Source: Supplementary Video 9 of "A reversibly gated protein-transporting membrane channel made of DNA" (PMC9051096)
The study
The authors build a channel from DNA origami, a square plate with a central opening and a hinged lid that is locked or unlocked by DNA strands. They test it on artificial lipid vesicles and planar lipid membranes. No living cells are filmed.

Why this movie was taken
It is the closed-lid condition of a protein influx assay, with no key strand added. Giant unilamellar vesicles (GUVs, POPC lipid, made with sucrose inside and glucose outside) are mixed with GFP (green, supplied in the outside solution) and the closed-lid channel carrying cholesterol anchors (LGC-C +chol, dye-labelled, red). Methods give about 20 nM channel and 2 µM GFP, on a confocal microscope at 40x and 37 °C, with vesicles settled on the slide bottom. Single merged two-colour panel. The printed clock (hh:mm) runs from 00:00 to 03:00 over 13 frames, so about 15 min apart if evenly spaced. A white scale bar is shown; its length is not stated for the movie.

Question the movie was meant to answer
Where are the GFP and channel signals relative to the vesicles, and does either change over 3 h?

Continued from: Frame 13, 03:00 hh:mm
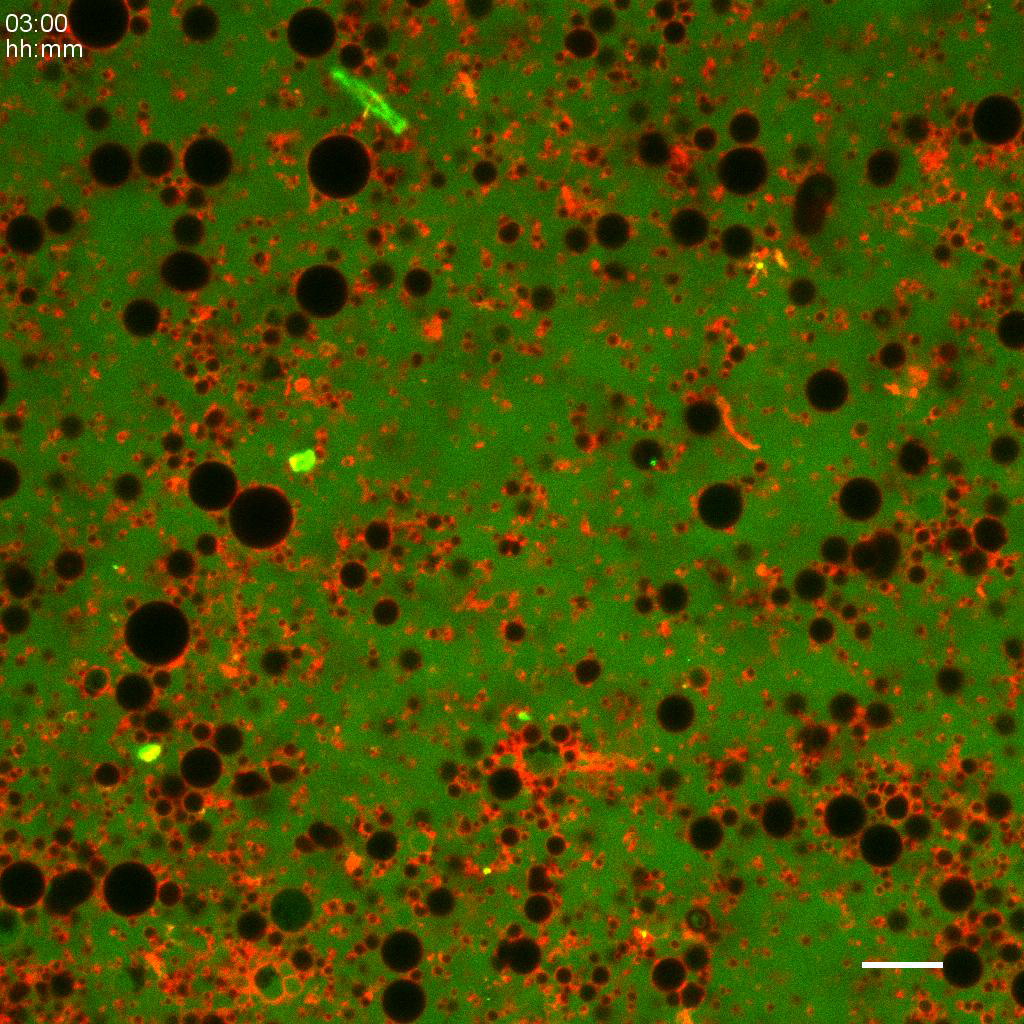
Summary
POPC bilayers keep sucrose inside and GFP outside, while cholesterol-anchored DNA plates bind the lipid from the surrounding solution. GFP should cross only through a defect or an open, membrane-spanning channel, and without key strand the lids should stay locked. At 00:00 nearly all large lumens are dark and channel signal on the rims is faint and patchy. Channel then loads steadily: mean rim signal on large vesicles roughly doubles by 02:30, about half of that gain comes after the first hour, and it levels off only between 02:30 and 03:00. Anchoring probably drives most of it, with settled coated lipid and aggregates adding to the patches. None of 48 larger vesicles followed individually from 00:15 to 03:00 gains GFP, so bound channel rarely ruptures them and admits no detectable GFP. Exceptions are few. A lower-left vesicle at about half the outside level and compartments in the lower central cluster hold GFP from the start. One dark vesicle vanishes between 00:45 and 01:00 and a small one between 02:45 and 03:00, probably by rupture or drift. A small vesicle fills between 01:45 and 02:00, and another part-fills by 02:15.

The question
GFP stays mainly outside the vesicles throughout, and most lumens remain dark to 03:00. Channel lies on membranes, among small vesicles and in clumps; it increases until about 02:30, on nearly every vesicle, too consistently for focus alone. So GFP localisation barely changes and channel localisation strengthens. This film only partly answers why GFP stays out, because locked lids and plates that bind without spanning the bilayer look the same here. The companion films help: with lidless or unlocked cholesterol channels, 15 of 52 and 32 of 62 larger dark vesicles took up GFP within about 3 h, most jumping within one 15 min step, and re-closed channels let in none of 15. That favours the lid as the barrier, although equal insertion of closed and open plates is not shown. Without cholesterol, vesicles showed no channel rims, so the rims here depend on the anchors.

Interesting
1. A small vesicle fills between 01:45 and 02:00 and stays filled, with its channel rim intact, while its neighbours stay dark. This could be a membrane defect or a rare leaky channel; I am fairly sure it is real entry, because single-step filling with a retained rim is also how vesicles fill in the unlocked-channel film. Single-vesicle tracking in z-stacks, with channel-free controls, would test the cause.

2. The vesicle with intermediate GFP stays near half the outside level for 3 h. It probably leaked early and resealed, or trapped GFP before filming; I am fairly sure the level is stable, less sure of the cause. Vesicles also stall part-filled in the lidless film, so entry can stop before equilibrium. Bleaching its lumen would show whether GFP still exchanges, and adding a second soluble dye would test for continuing entry.

3. A channel-bearing filament appears beside a vesicle by 01:30 and changes shape until 03:00. Crowded plates on one leaflet might bend membrane into a tubule, as curved cholesterol-anchored origami does (PMC5824810), but a drifting string of aggregates remains possible; my confidence is low. A lipid dye, FRAP along the filament and a titration of channel density would distinguish them.

